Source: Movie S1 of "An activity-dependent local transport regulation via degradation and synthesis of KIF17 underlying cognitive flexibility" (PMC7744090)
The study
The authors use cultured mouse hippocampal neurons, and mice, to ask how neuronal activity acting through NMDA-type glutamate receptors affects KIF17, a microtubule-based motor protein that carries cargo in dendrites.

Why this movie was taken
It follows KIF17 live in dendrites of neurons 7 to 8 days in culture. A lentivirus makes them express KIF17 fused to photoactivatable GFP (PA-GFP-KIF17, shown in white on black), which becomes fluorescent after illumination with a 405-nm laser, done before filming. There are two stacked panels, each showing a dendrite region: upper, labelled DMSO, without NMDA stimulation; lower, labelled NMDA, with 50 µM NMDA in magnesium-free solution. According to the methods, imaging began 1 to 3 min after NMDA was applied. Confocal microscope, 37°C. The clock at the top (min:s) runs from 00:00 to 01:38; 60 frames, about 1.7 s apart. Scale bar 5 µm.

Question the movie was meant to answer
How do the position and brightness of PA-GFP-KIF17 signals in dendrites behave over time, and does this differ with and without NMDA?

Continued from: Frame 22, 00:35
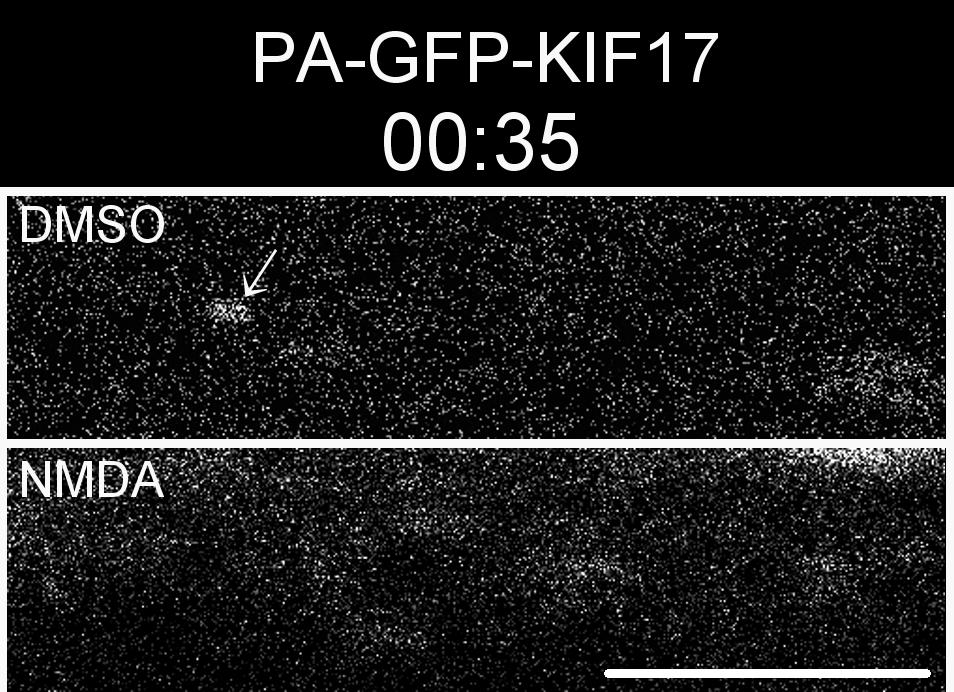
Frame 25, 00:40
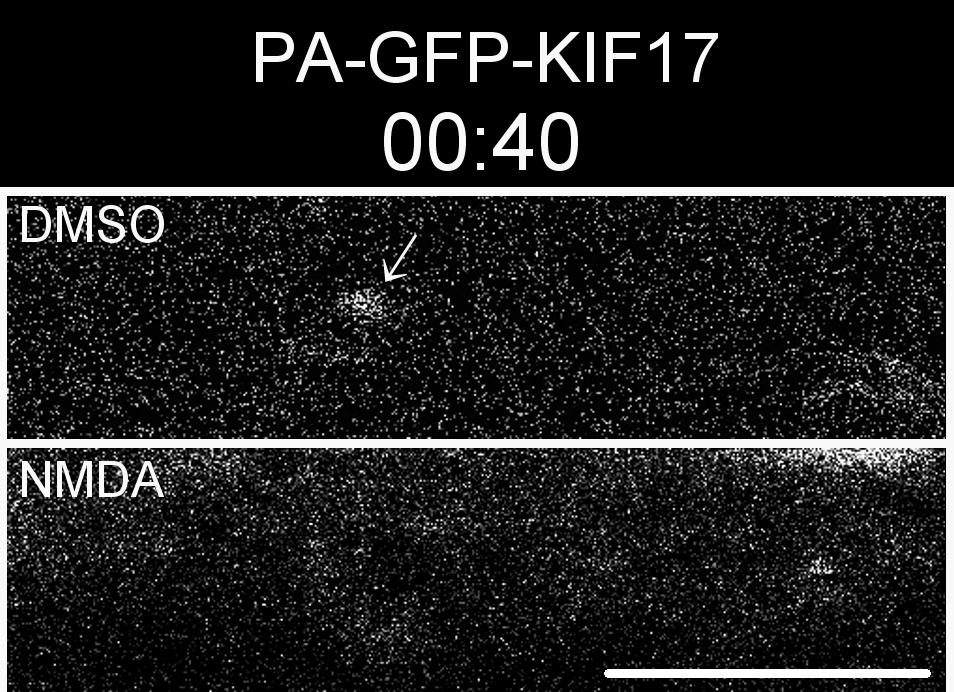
The control KIF17 cluster has settled into fast, sustained transport. It takes three near-equal steps of about 0.7 µm in the same direction, roughly 0.4 µm/s, covering 2 µm. Its run since 28 s is now nearly 4 µm without a reversal, close to the NMDA-treated cluster's earlier run in speed and length. Such even steps suggest that several motors share the cargo with little opposition. The cluster passes the faint streak about 0.7 µm to one side, and the streak has been drifting the opposite way, so it is probably separate KIF17 on another track.

The NMDA-treated dendrite's loose patch now stops advancing and fades, weak at 36 s and lost in the background by 40 s, just short of the nearer spot. That spot does not brighten, so the patch has not simply joined it. Spreading followed by disappearance fits dispersal, with or without degradation, though defocus is not excluded. The farther spot sharpens while the nearer one nearly fades, which a single uniform focus shift would not easily give. The bright marginal accumulation persists, so KIF17 is not being lost throughout this dendrite.

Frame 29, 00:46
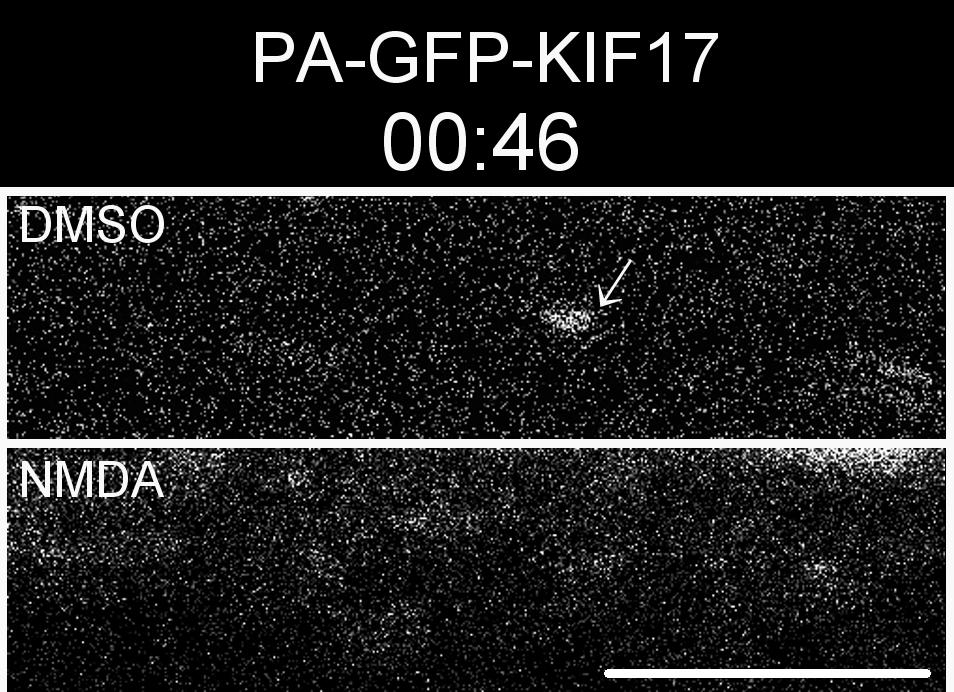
The control KIF17 cluster is now in sustained long-range transport, covering about 3.2 µm since 40 s, roughly 0.5 µm/s on average. Its steps are no longer even: about 0.8, 1.1, 0.5 and 0.8 µm, so it peaks near 0.65 µm/s around 43 s and dips near 0.3 µm/s before recovering. Its run since 28 s is about 7 µm without reversal, which favours several motors on one cargo, with the number engaged fluctuating. The cluster loosens at 43 s, during its fastest step, but is compact and bright by 46 s, with no clear loss of KIF17. The streak stays behind, supporting separate KIF17.

The NMDA-treated dendrite shows no returning traveller about 6 s after its loose patch faded, already about twice the length of its dip around 15 s, making dispersal or degradation more plausible, though still unproven. The nearer spot is again visible as a diffuse patch, so such spots flicker too much to settle whether focus changed. The marginal accumulation persists.

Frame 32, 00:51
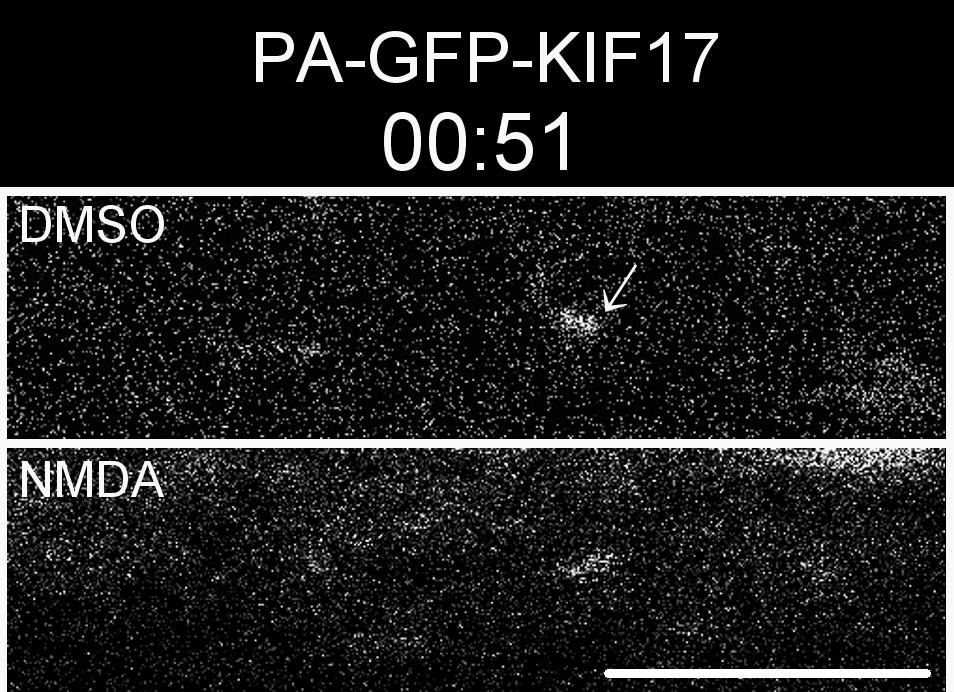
The control KIF17 cluster has stalled after its long run. It advances about 0.15 µm by 48 s, then shifts less than 0.05 µm per frame, so its mean speed falls from roughly 0.5 µm/s to 0.03 µm/s. It stays visible, loosening slightly but without clear loss of KIF17, so transport has stopped while the assembly persists. The end of a microtubule track, an obstacle, a tether or balanced opposing motors could hold it; none is visible. Because this happens without NMDA, stalling alone cannot be taken as an NMDA response. The faint streak meanwhile drifts about another 0.5 µm backward, so transport has not stopped throughout this dendrite.

In the NMDA-treated dendrite, the nearer spot almost disappears at 50 s, then becomes compact and bright close to its earlier site. This probably reflects its usual flicker rather than new KIF17 or the lost cluster returning. A separate spot appears about 1.5 µm away at 50 s and is gone by 51 s, too brief to call transport. The former traveller has now been undetectable for about 11 s, which fits lasting loss but does not identify dispersal or degradation.

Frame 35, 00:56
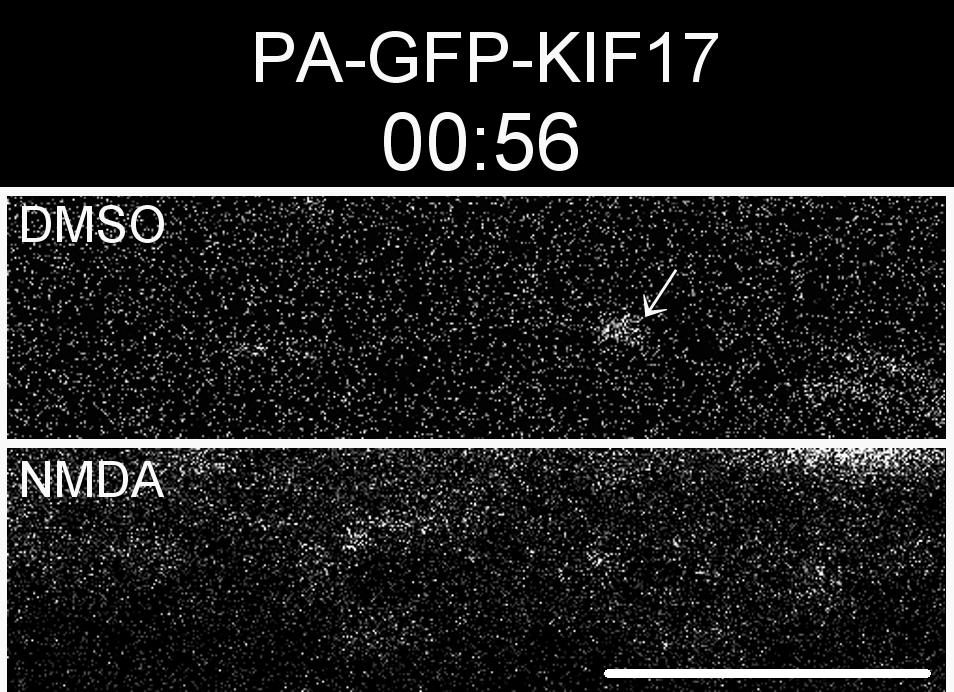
The control KIF17 cluster resumes transport, so its stall was a pause and its motors were not permanently disabled. It advances about 0.15 µm by 53 s, holds still until 55 s, then steps nearly 0.5 µm in its original direction by 56 s, close to 0.3 µm/s. Restarting the same way suggests motors re-engaged a microtubule, and makes a permanent track end or fixed tether less likely. The cluster is looser and dimmer at 56 s, but movement during the scan or defocus has done this before, so KIF17 loss cannot be inferred. The streak slides about 0.3 µm further back, some 3.5 µm from where it was at 10 s.

In the NMDA-treated dendrite, the nearer KIF17 spot fades, partly recovers and is small by 56 s, continuing its flicker without net transport. A compact spot appears well behind where the traveller faded, beside existing diffuse signal; one frame cannot show whether it is moving, and its position makes it unlikely to be the traveller. The traveller has now been undetectable for about 16 s, whereas the control assembly has survived a pause.

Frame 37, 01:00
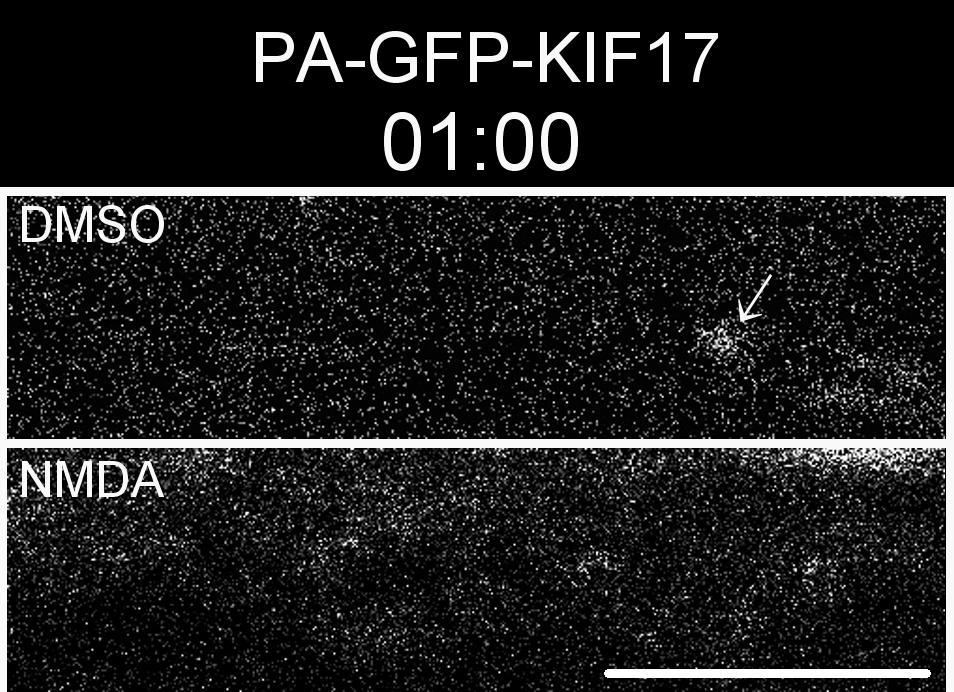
The control KIF17 cluster returns to fast transport, so the small step at 56 s was the start of a new run. It covers about 1.1 µm by 58 s, near 0.65 µm/s and matching its earlier peak, then about 0.45 µm by 60 s, near 0.3 µm/s, always in its original direction. Full speed after a stall of several seconds suggests the motors kept their activity and were held back or detached only temporarily. The cluster is compact and bright at 58 s, so its dimming at 56 s was not KIF17 loss; it is looser again by 60 s, within its usual variation. The control streak stays in place and fades to near the noise.

In the NMDA-treated dendrite, the spot that appeared at 56 s shifts only about 0.1 µm and weakens, so it is not a new traveller. The two spots further along also show no net transport, and the marginal accumulation persists. The former traveller has been undetectable for about 20 s, still without evidence separating dispersal, degradation and defocus.

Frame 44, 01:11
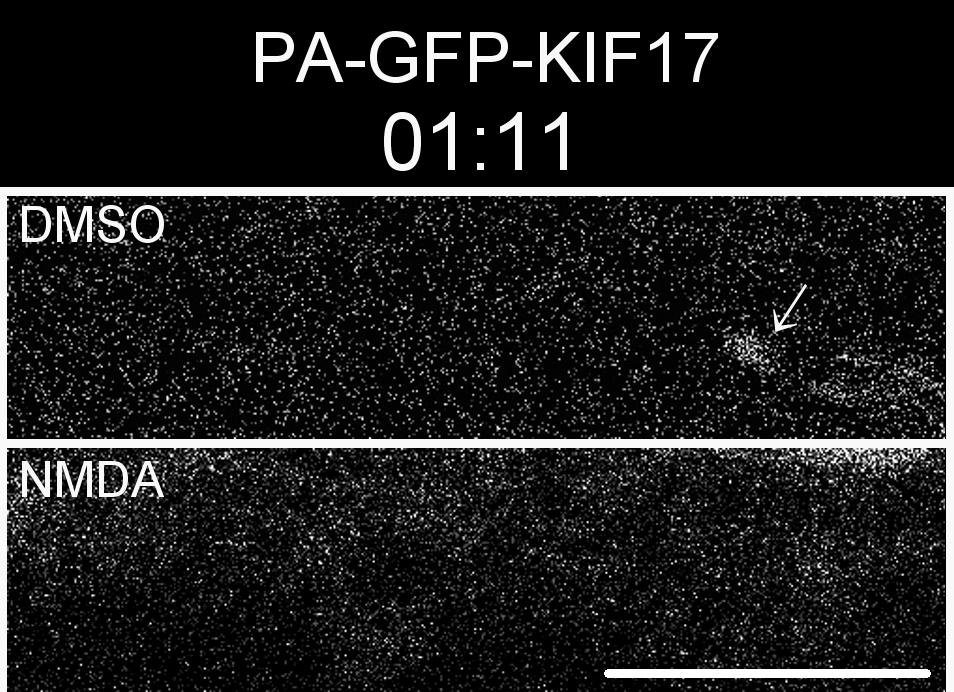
The control KIF17 cluster pauses, backs up for the first time, then resumes its original direction. It barely moves until 61 s, slips back about 0.55 µm by 68 s at roughly 0.1 µm/s, then advances about 0.4 and 0.6 µm by 71 s, reaching about 0.35 µm/s. A brief win by opposing motors would explain this: dynein, or motors on an oppositely oriented microtubule. Drift of a loosely held cargo could also do it, as the backward phase is slow, but the weak signal ahead shows no clear matching shift, so whole-dendrite movement is less likely. The cluster dims near 66 s yet is clear again by 71 s, so changing direction cost it no obvious KIF17.

In the NMDA-treated dendrite, the two spots further along flicker in place and are diffuse or lost in noise by 71 s, while the marginal accumulation persists. The traveller remains undetectable about 31 s after its last trace, which still does not separate dispersal, degradation and defocus.

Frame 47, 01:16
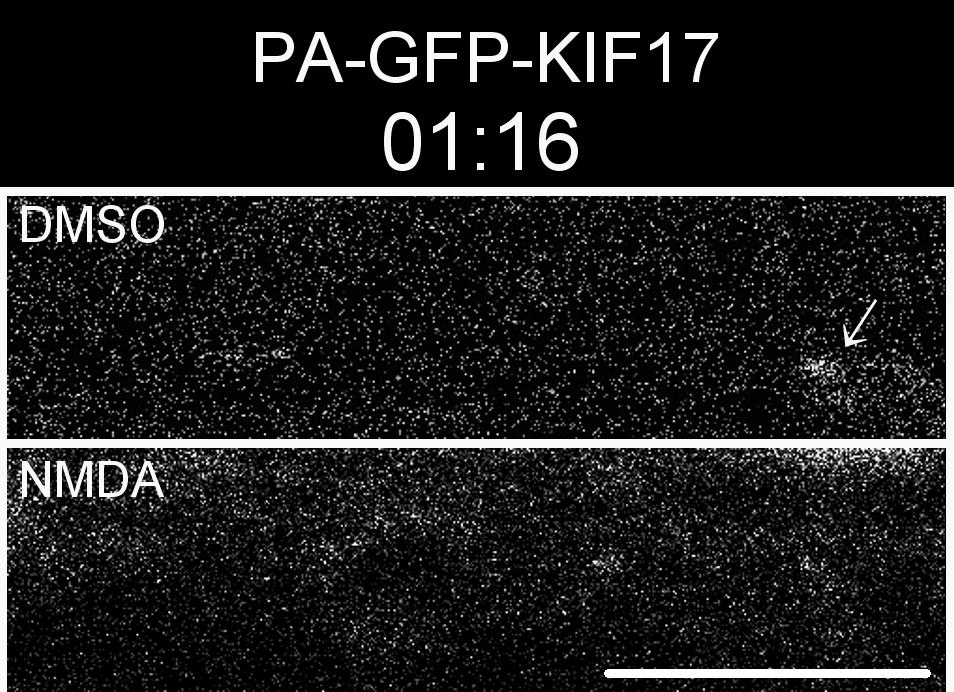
The control KIF17 cluster carries its restarted run to the weak, elongated KIF17 signal ahead, then stops beside it. It advances about 0.65 µm by 73 s, near 0.4 µm/s, and about 0.5 µm by 75 s, near 0.3 µm/s, then hardly moves by 76 s. After the backward slip, two more steps in the original direction suggest the motors driving that heading regained control. The halt could be another pause, crowding, or capture where KIF17 already accumulates, but one motionless interval cannot tell these apart. The cluster looks looser, and its signal now overlaps the existing pool, so its brightness no longer reports KIF17 loss or gain reliably. The faint streak left behind is visible again, so its earlier fading was not a lasting loss.

In the NMDA-treated dendrite, a spot sharpens between 75 and 76 s without travelling, probably one of the two that flicker in place. The former traveller remains undetectable about 36 s after its last trace.

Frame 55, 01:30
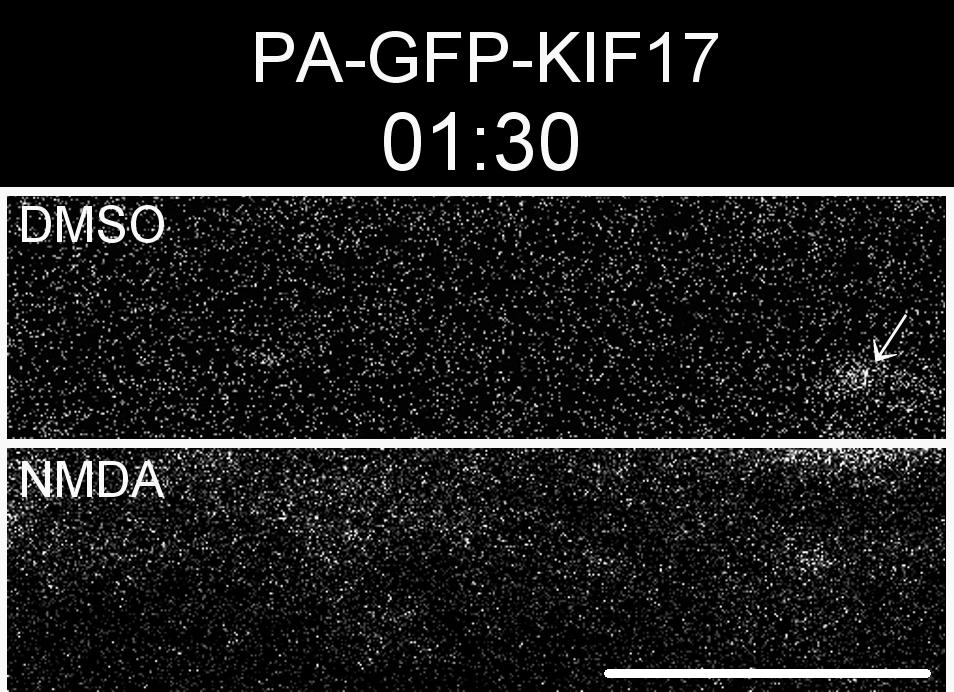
The control KIF17 cluster is mostly held beside the KIF17 pool ahead, then starts to edge forward again. It creeps only about 0.2 µm by 85 s, roughly 0.02 µm/s, then moves another 0.35 µm by 90 s, with the last step near 0.1 µm/s in its original direction. This makes permanent capture at the pool, one option I raised at 76 s, less likely; crowding or weakly engaged motors would fit better. Changing overlap with the pool could still mimic some of so small a shift. The cluster is looser, but a KIF17 signal remains there about 85 s after it entered, so stalling has not led to its disappearance.

In the NMDA-treated dendrite, the two spots further along flicker in place, and a compact signal within the diffuse patch behind them at 85 s is gone by 88 s. None replaces the traveller, now undetectable for about 50 s, whereas the marginal accumulation persists. That contrast still rests on one cluster per condition.

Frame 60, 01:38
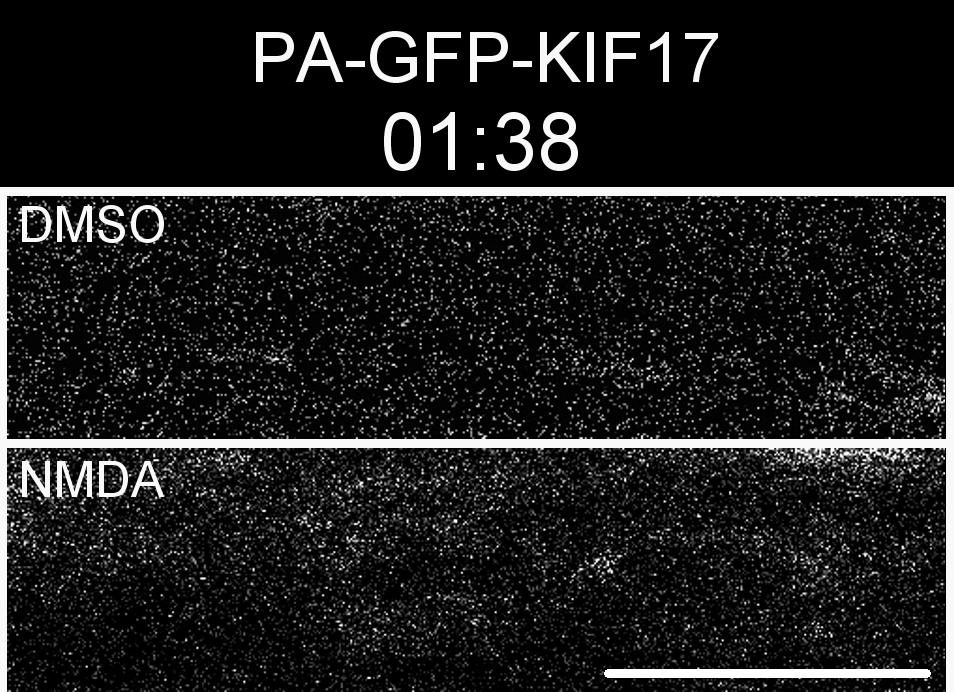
The control KIF17 cluster breaks away from the pool and carries its cargo-sized signal to the end of the filmed dendrite. It creeps at roughly 0.1 µm/s until 93 s, takes two steps of about 0.4 µm, near 0.25 µm/s, by 96 s, then lies partly outside the region, so its apparent halt by 98 s cannot be called a stall. Leaving the pool makes capture there still less likely; motors probably regained a firm hold on a microtubule. From about 93 s a second, elongated KIF17 signal, 1.5 to 2 µm long, appears behind the pool and moves the opposite way, about 1.5 µm by 98 s at roughly 0.3 µm/s. The pool itself remains, so this is probably KIF17 leaving it, perhaps pulled by dynein or along an oppositely oriented microtubule, though the signal is faint.

In the NMDA-treated dendrite, the two spots flicker without travelling, and the traveller stays absent about 58 s after its last trace. Control KIF17 thus stayed visible across almost the whole region despite pauses, while the NMDA traveller moved as fast but loosened after about 24 s and was gone about 10 s later. This fits calcium-triggered dispersal or proteolysis more than motor arrest, but one cluster each and possible defocus leave that unproven.

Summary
KIF17 is a microtubule motor known to carry GluN2B-containing vesicles in dendrites. The bright clusters here are probably several motors on one cargo, though no cargo marker confirms this; single KIF17 dimers in COS cells run only about 0.6 µm (PMC2749942). The control cluster enters at about 5 s, creeps until 28 s, then runs about 7 µm by 46 s, peaking near 0.65 µm/s. It stalls until about 55 s, restarts, slips back about 0.55 µm between 61 and 68 s, and recovers. It lingers beside a KIF17 pool from 76 to 90 s, then reaches the far end of the region by 98 s. Fluctuating motor engagement or opposing motors would explain this stop-and-go transport. Fainter, elongated KIF17 moves the opposite way in the same dendrite.

The NMDA-treated cluster enters at about 6 s, stalls and dims near 15 s, then runs about 4 µm at up to 0.6 µm/s, dimming somewhat on the way. It slows from 26 s and loosens at 30 s. The loose patch still creeps about 0.7 µm forward with little loss of total signal until 35 s, then fades into the background by 40 s and does not return. The marginal accumulation in that dendrite persists.

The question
The movie answers partly. Without NMDA, the KIF17 cluster moves intermittently, mostly one way, and stays detectable for over 90 s across about 14 µm (21, 35, 56 and 98 s). With NMDA, a cluster reaches similar speeds (21 s) but loosens after about 24 s (30 to 35 s), is gone by 40 s and stays absent (56 and 98 s). The visible difference is therefore persistence of the signal, not peak speed. Spreading followed by lasting loss fits dispersal or proteolysis. Defocus remains possible: this cluster dimmed and recovered around 15 s, and the margin of its dendrite brightened by about a third from 28 to 38 s as the dendrite shifted slightly sideways. One cluster per condition, and no pre-NMDA baseline, cannot establish an effect or its mechanism.

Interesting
1. KIF17 moves both ways in the control dendrite. The faint streak, about 1.3 µm long, drifts roughly 3.5 µm against the cluster's heading between 10 and 56 s, about 0.08 µm/s, then stops, while the pool ahead stays put. A second elongated signal leaves the pool region backward at about 0.3 µm/s from 93 s. Dynein or oppositely oriented microtubules could drive these. I am fairly sure of the first movement, less of the second, and not of the cause. Dynein inhibition with a microtubule-polarity marker would test it.

2. The control cluster slips backward, then recovers (61–71 s), and lingers beside the pool before leaving. Opposing motors and local crowding could explain these; in a reconstituted system, dynein and a kinesin on one vesicle are enough to give runs, pauses and reversals (PMC10662051). I am fairly sure of the movements, not the causes. Co-imaging dynein, GluN2B and microtubule polarity would help.

3. In NMDA, the traveller spreads and fades while two stationary spots keep their signal. Cargo-bound KIF17 might be more vulnerable than a pool. Confidence is low: a diffuse patch there also loses about 40% of its signal, but the control streak loses about 30%, so slow fading is not specific to NMDA. Volume imaging of many clusters before and after NMDA, with calcium and cargo markers, plus CaMKII, calpain or proteasome inhibitors, would separate release, degradation and defocus.

